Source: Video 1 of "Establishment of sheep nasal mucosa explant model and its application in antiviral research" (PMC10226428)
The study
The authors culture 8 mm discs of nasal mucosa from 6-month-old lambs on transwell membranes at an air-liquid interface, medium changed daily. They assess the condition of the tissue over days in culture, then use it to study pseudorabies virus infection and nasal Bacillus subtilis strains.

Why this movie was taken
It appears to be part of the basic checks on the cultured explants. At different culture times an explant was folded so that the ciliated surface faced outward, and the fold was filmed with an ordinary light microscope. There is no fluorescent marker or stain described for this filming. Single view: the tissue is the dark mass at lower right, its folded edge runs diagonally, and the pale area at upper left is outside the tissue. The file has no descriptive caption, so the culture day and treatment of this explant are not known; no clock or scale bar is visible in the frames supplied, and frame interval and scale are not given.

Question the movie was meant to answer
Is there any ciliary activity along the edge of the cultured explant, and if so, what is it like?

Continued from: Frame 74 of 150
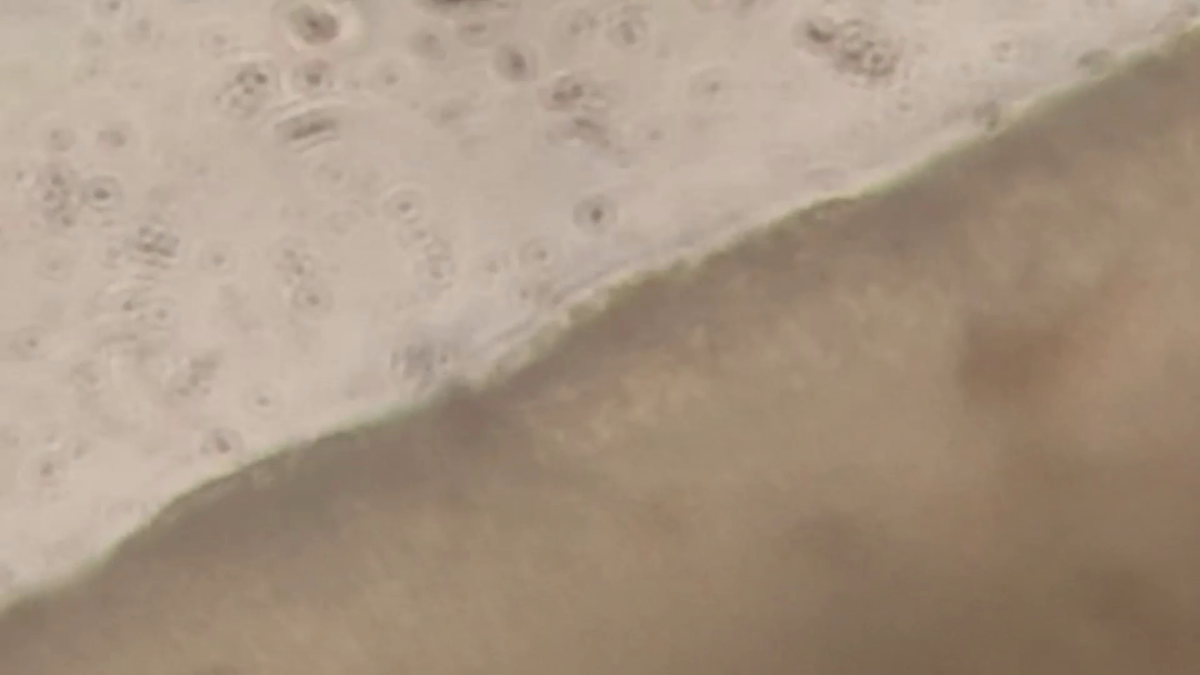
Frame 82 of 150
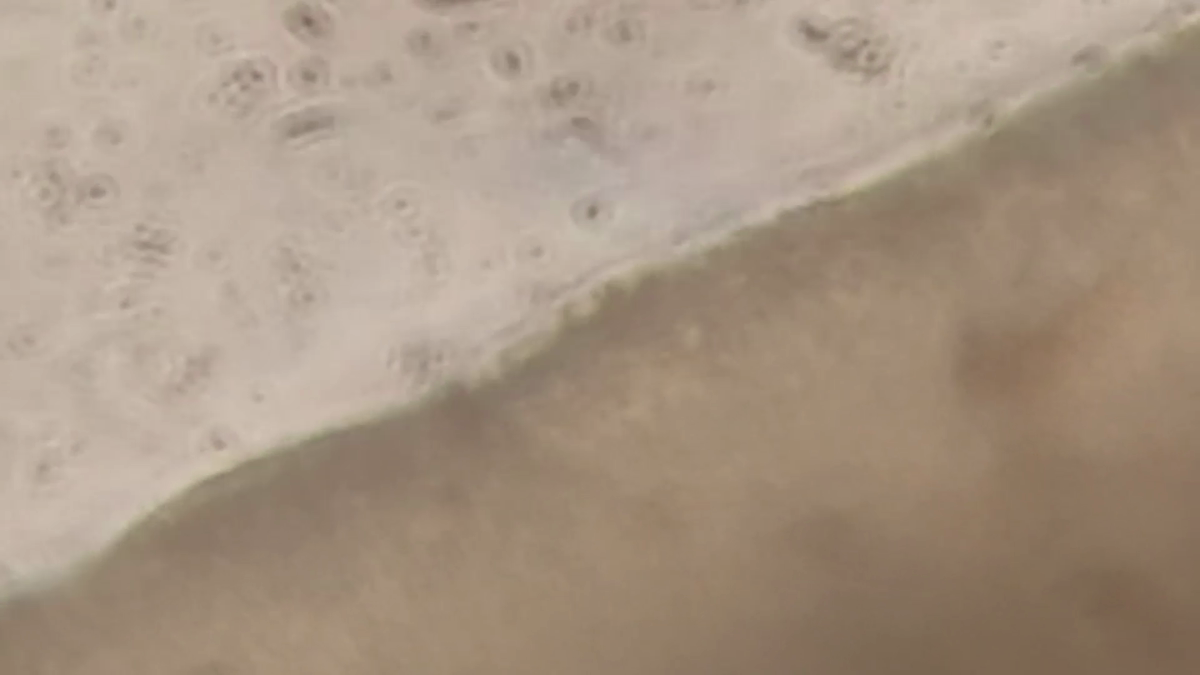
The epithelium is probably still beating along the middle of the fold, its apical fringe reworked while the tissue border stays continuous. The fringe smooths by about frame 77, breaks into distinct teeth at 78, becomes finer and more joined through 79-81, and is notched again by 82. In nearly every step the pattern moves toward the anchored clump. Groups of cilia beating one after another could produce this, and a video-coding rhythm would not by itself travel along the surface. Two toothed states four frames apart are too little for a beat rate. The anchored clump also loses and regains contrast, so not every change in the fringe should be credited to cilia.

Far out in the fluid, the ring-like body I have been following slips past settled bodies and leaves the field by about frame 79. It held nearly the same speed for some twenty frames, which a decaying push from folding would hardly sustain, so a continuing driver is likely. The haze reappears and vanishes in different places without a connected path, so it is more likely a video effect than drifting mucus.

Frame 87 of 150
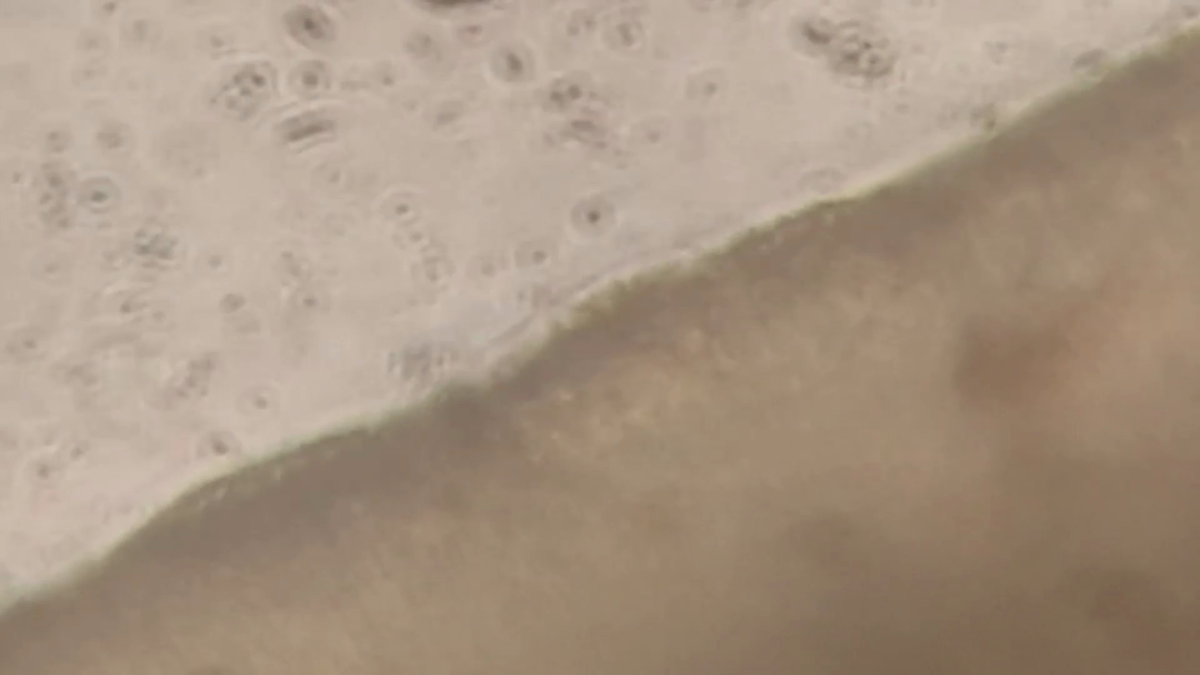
The epithelium is still reworking its apical fringe along the middle of the fold, and this interval gives cleaner support for beating. The distinct teeth smooth into a finer edge through frames 83-84, gather into broader lobes at 85, become coarse and deeply notched at 86, then turn finer and jagged by 87. From 84 onward the settled bodies keep nearly constant outlines and the anchored clump stays in place, so general loss and recovery of image detail explains these last changes poorly. In all five steps the pattern moves toward the clump, and the flank beyond the clump ripples the same way each time.

Strongly toothed states now fall near frames 78, 82 and 86. That may reflect groups of cilia returning to a similar stroke phase, but three returns do not make a beat frequency, and sampling slower than the beat could give the same spacing.

The line outside the teeth fades and returns with a changed curve, probably cilia tips or mucus they move. The distant haze vanishes by 84 without travelling. A faint ring-like body far from the tissue does travel, along the fold and away from the clump, so the current probably continues.

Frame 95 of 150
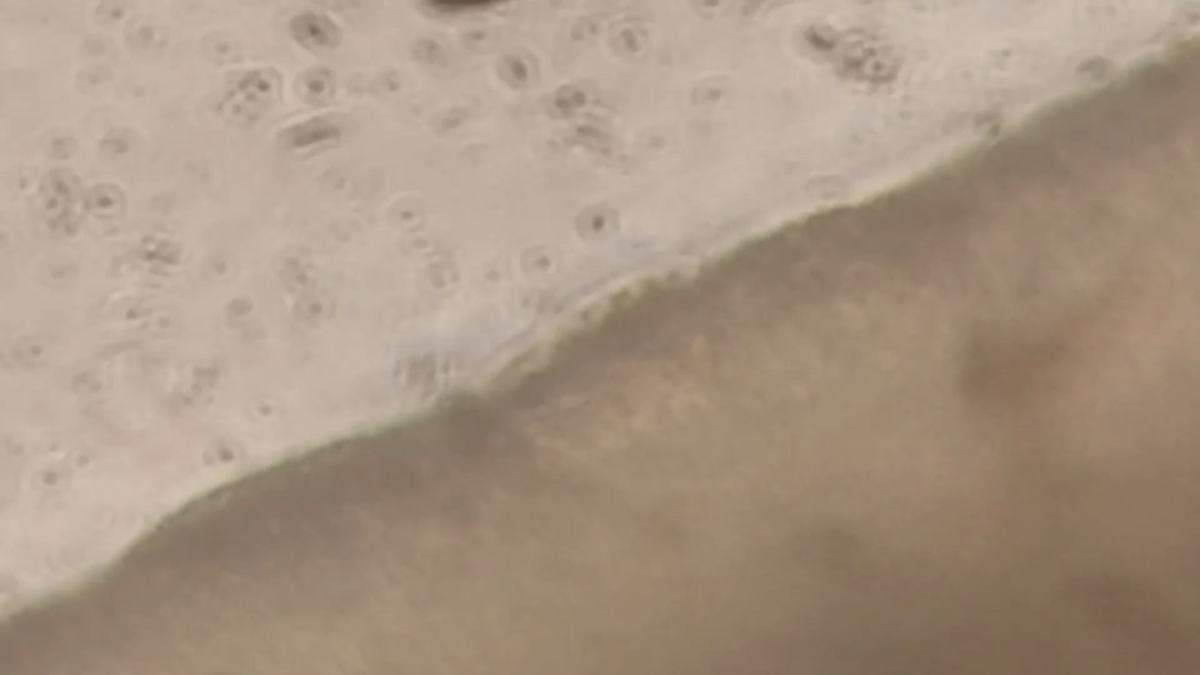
The epithelium is probably still beating along the middle of the fold, and its fringe keeps returning to similar shapes as its ripple passes toward the anchored clump. The jagged edge smooths by frame 88, lies flatter through 91-92 and is notched again at 94, leaving rounded lobes at 95. At 90 and 94 a small notch opens at almost the same spot beside the clump, although at 90 the fringe as a whole is rather flat. The clump and settled bodies change little beyond a common drift.

This is how a travelling wave would look from one spot: each patch recurs while the whole fringe does not. Since the start, patches beside the clump have tended to return about every four to five frames; if the video ran at about 30 frames per second, that would mean roughly 6-7 beats per second, plausible for airway cilia and somewhat below the 10-15 per second measured in excised sheep trachea (PMC8827335). The frame interval is unknown, though, and a faster beat sampled too slowly could look the same.

Specks just inside both flanks fade together, probably compression rather than ciliary activity. The passing haze has no path, but a faint ring-like body far out keeps drifting along the fold, so weak evidence of transport remains.

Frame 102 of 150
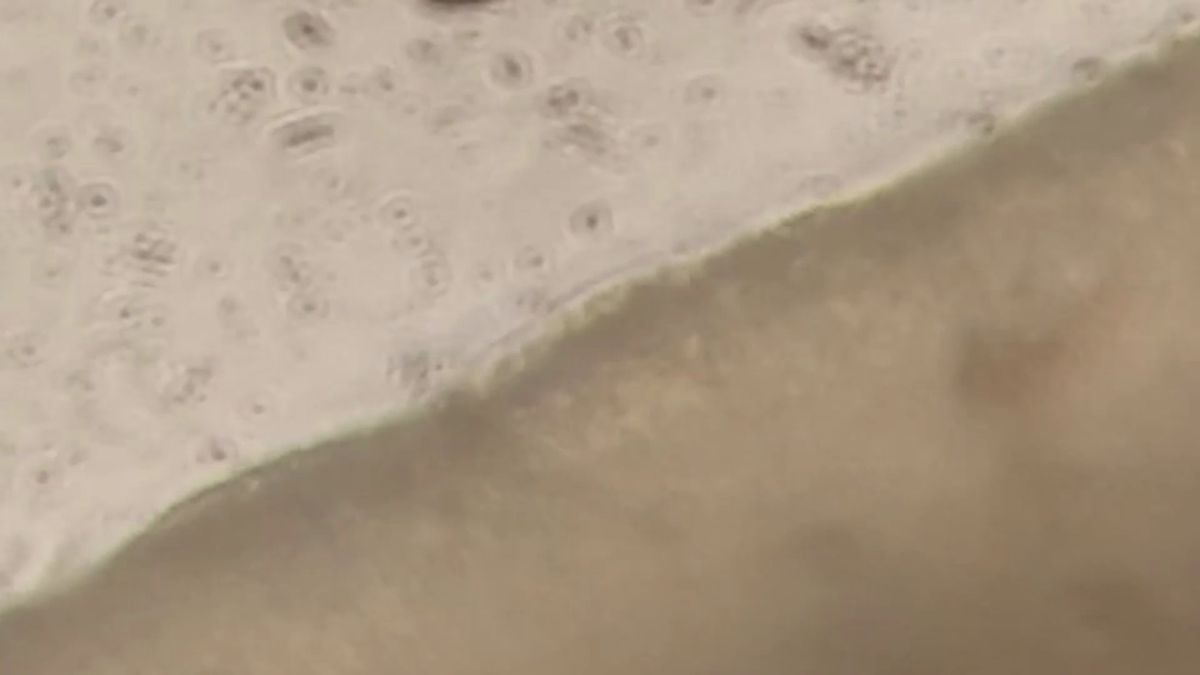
The epithelium is probably still beating along the middle of the fold. The lobed fringe becomes finer and flatter through frames 96-97, carries more separate teeth at 100-101, and is finely jagged by 102, with a small pale notch again beside the anchored clump. The clump and settled bodies shift only together. Strong teeth spread over neighbouring frames rather than returning all at once, which fits a wave passing along the fringe better than one rhythm shared by the whole stretch: in six of seven steps the pattern moves toward the clump, and the flank beyond the clump ripples the same way. The tentative rate of 6-7 beats per second still depends on an unknown frame interval.

Far out, faint out-of-focus bodies continue along the fold, away from the clump. At the far end of the flank beyond the clump, a blurred, pale-and-dark body appears against the apical surface by 102, faintly suggested one frame earlier. It may be a mucus globule or shed cell brought in by the same current, though its own path is not yet long enough to show that.

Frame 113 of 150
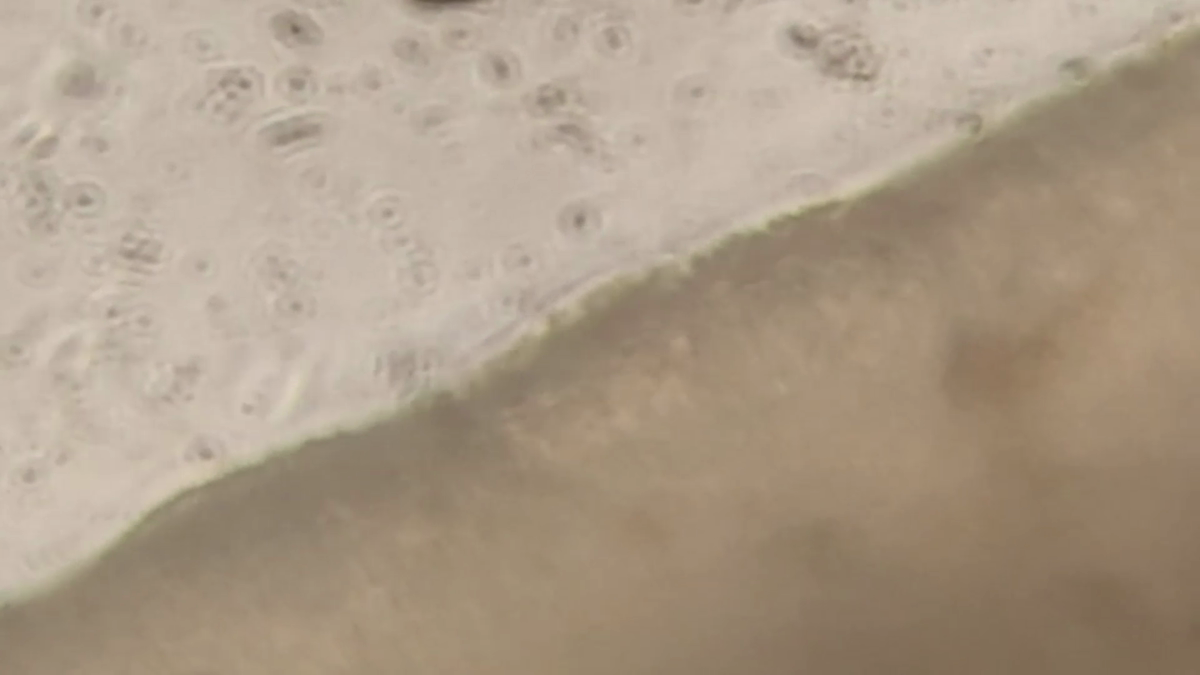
Fluid is carried along the fold in one direction, the clearest transport so far and what a working ciliated epithelium should produce. The blurred body I hesitated over at 102 can now be followed. It moves at a nearly steady pace close to the smoother flank toward the anchored clump, passing a settled body around 109-111 without dislodging it. By 111-113, two other blurred bodies farther from the tissue are heading roughly the same way. They are probably floating mucus globules or shed cells.

The body nearest the epithelium appears to travel slightly faster than those farther out. Flow driven by cilia at the surface would fall off in this way, though the bodies' depths are unknown and bulk drift could contribute. Transport past the smooth flank does not prove its own cilia beat, because neighbouring patches could drag this fluid.

The middle fringe keeps shifting between toothed and finer shapes, so beating remains likely, but its ripple is less consistent in direction here than before.

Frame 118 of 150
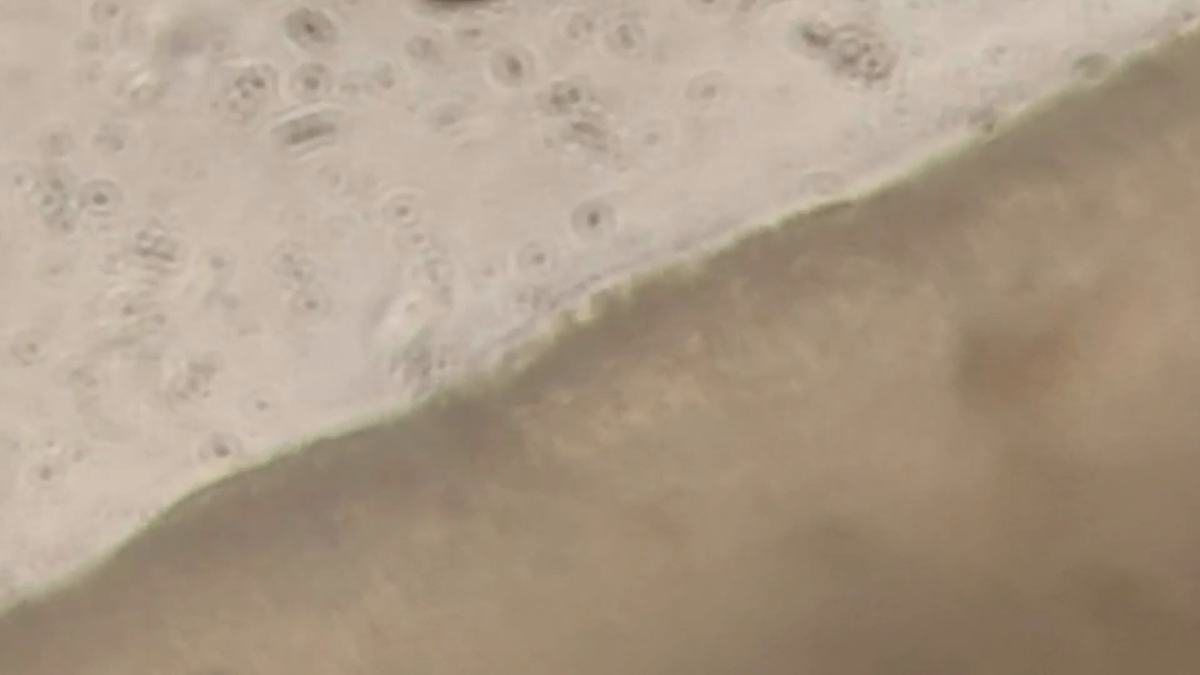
Fluid still carries several bodies one way along the explant, but their speeds do not point strongly to drive from the epithelial surface. The pale body near the smooth flank continues to the anchored clump and begins to pass just outside it by 118 without dislodging it. Two or three blurred bodies farther out move roughly parallel to it at nearly the same pace, about 2% of the field's width per frame, well beyond the shared drift of the settled bodies. The nearest body leads by perhaps a tenth, too little to tell the sources apart. Ciliary pumping could drive such a broad current, but bulk drift across the dish explains similar speeds just as well.

The nearest body changes from a narrow streak to a broad oval and back, so it is probably a non-spherical mucus globule or shed cell tumbling in the flow, or changing focus.

The middle fringe smooths around 115 and is coarsely notched by 118. In all five steps its pattern moves toward the clump, against the passing bodies, so the teeth are not debris carried along by the current. Coordinated local beating remains likely, and is better supported than cilia as the source of the distant flow.

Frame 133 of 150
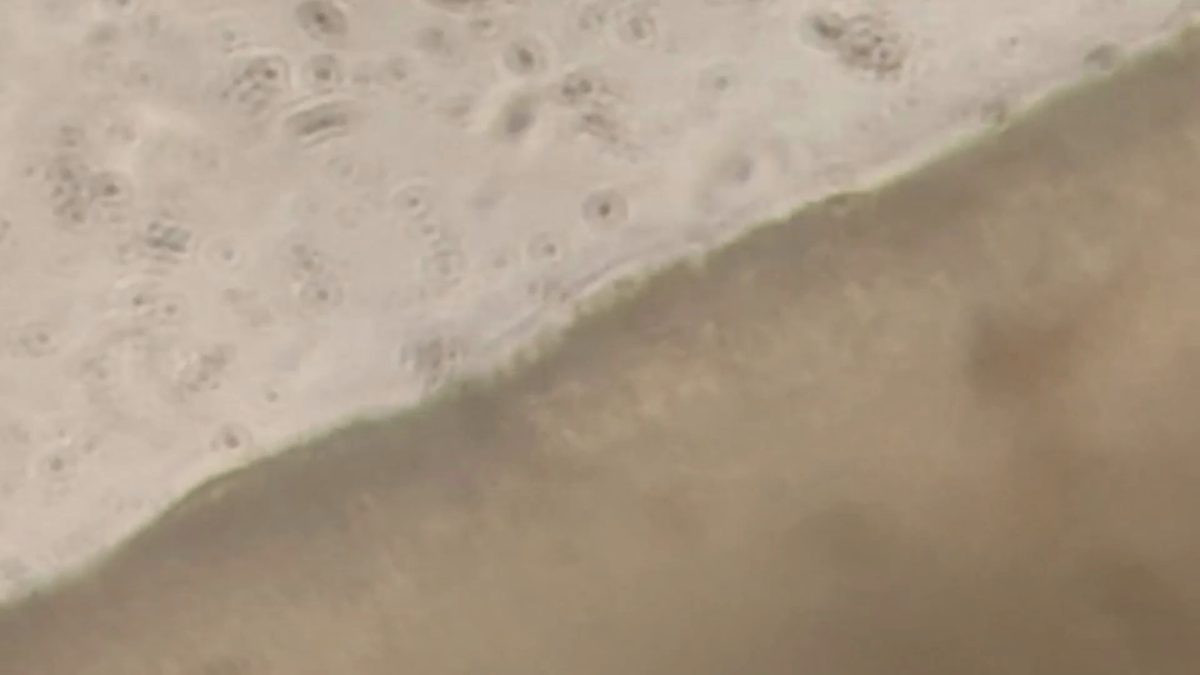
Fluid is still carrying bodies one way along the fold, now directly past the stretch of epithelium where cilia are probably beating. The body nearest the tissue goes by just outside the fringe and over a settled body near frame 128 without dislodging it, so it floats at another depth. It shows no clear acceleration there, and a second body farther out keeps nearly the same pace. A broad current explains this better than a strong local pump at that patch, although many cilia acting together could still drive it.

Around 125-128 the nearer body shows a defined outline and granular contents, which makes a shed cell or small cell cluster more likely than a plain mucus globule. Both bodies change from pale to dark while settled ones stay similarly focused, so they are probably shifting depth, perhaps also tumbling.

The epithelium's ripple is at its most regular here. The middle fringe alternates between finer and notched shapes, and in every one of the fifteen steps its pattern moves toward the anchored clump, opposite to the bodies gliding past; the flank beyond the clump follows suit in most steps. Cilia beating in sequence, a metachronal wave, are the best explanation.

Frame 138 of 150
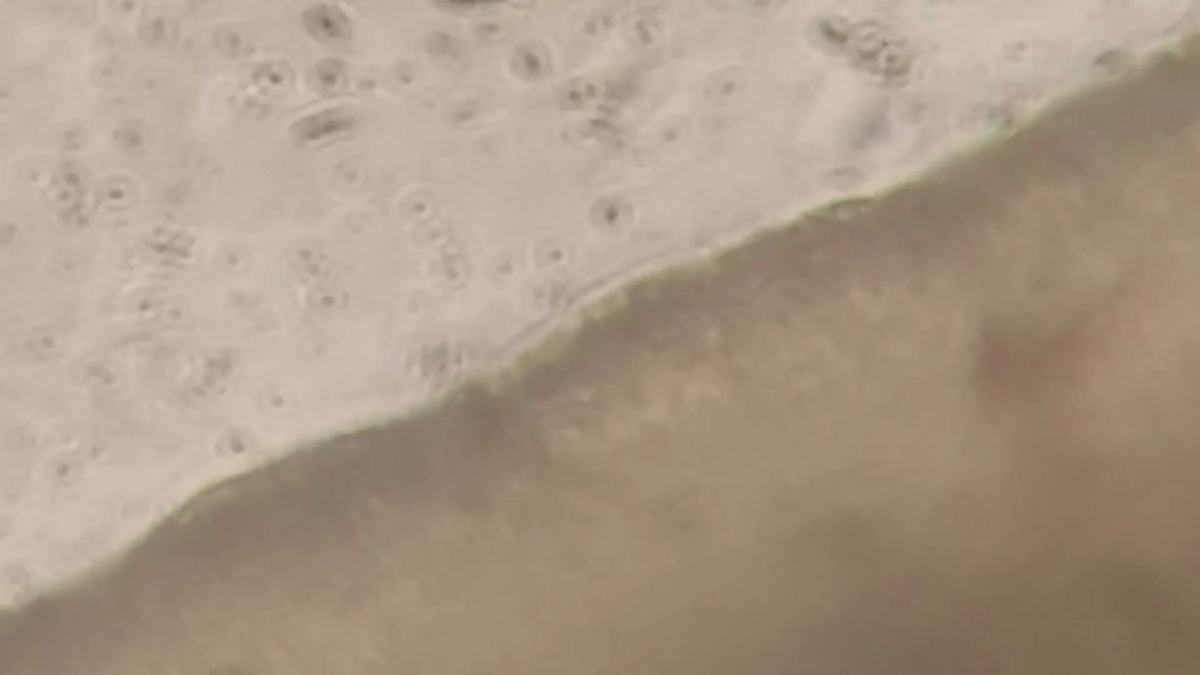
Fluid beside the explant is still flowing one way along the fold, carrying both floating bodies on past the active middle stretch at broadly similar rates. The farther one reaches a settled clump around 134-135, overlaps it through 137 and emerges beyond it as a faint blur by 138, while the clump stays put. The two are therefore probably at different depths. The body nearer the tissue fades to a pale, elongated smear as it moves along the next part of the fold, most likely leaving focus or tumbling. Neither slows obviously after passing the fringe, so a broad current remains the simplest reading; pumping by many cilia or bulk drift could sustain it.

The epithelium's fringe keeps changing, from small teeth at 133-134 to broader lobes at 135-136, sharper notches at 137 and a finer edge by 138. Over these five steps the middle shows no steady direction, so the wave is briefly irregular or its detail is lost. The flank away from the anchored clump does ripple toward the clump in most steps, and at 134 teeth extend briefly toward it, so the beating epithelium is probably wider than the obvious patch.

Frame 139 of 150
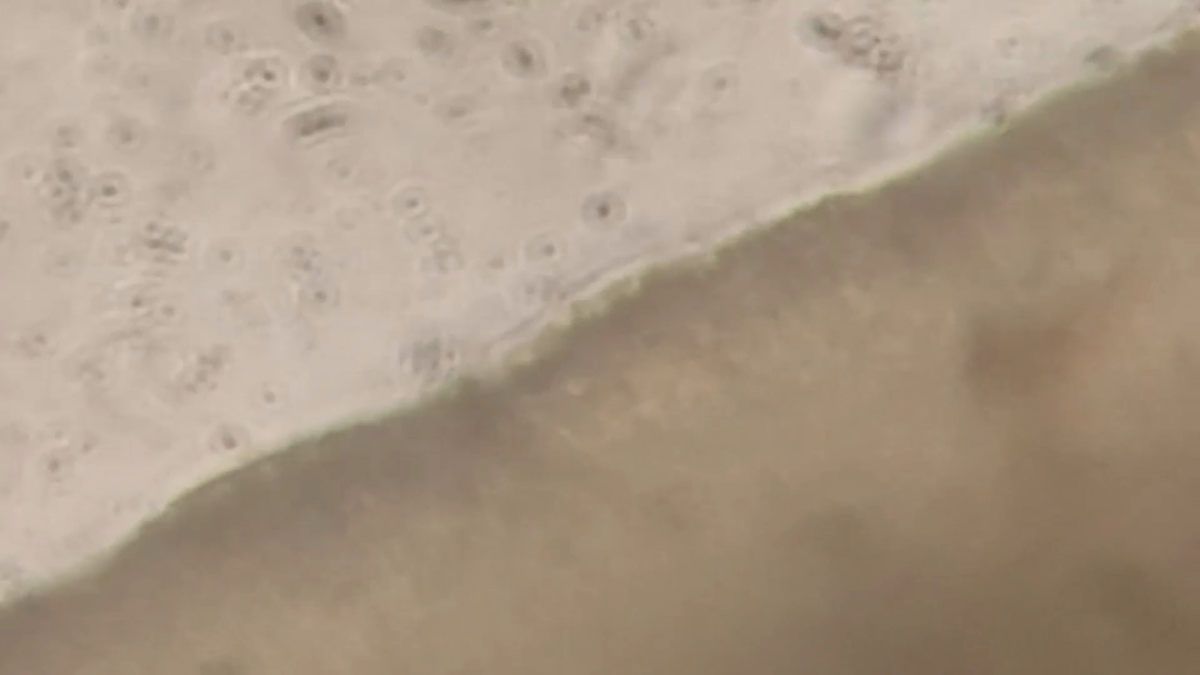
The explant and the settled bodies around it jump together by a small, equal amount. This is a nudge of the dish or camera, not ciliary work. Along the smoother flank beyond the anchored clump, the border and neighbouring bodies keep their spacing, and one step of that edge's slight unevenness is too little to add to the ripple seen there earlier.

Once that shared shift is allowed for, the epithelium's middle fringe still changes shape. Its fine edge becomes a row of more separate, rounded teeth, while the clump beside it stays put relative to the tissue. Groups of cilia at different stroke phases remain the probable cause, though one step gives no rate and part of the crisper outline may be compression.

The pale, elongated body nearest the tissue moves onward along the fold, against the direction of the jump, as does the body farther out. Relative to the tissue both advance about as far as in earlier steps, so the one-way flow continues unchanged; a similar speed at both distances cannot distinguish ciliary pumping from bulk drift.

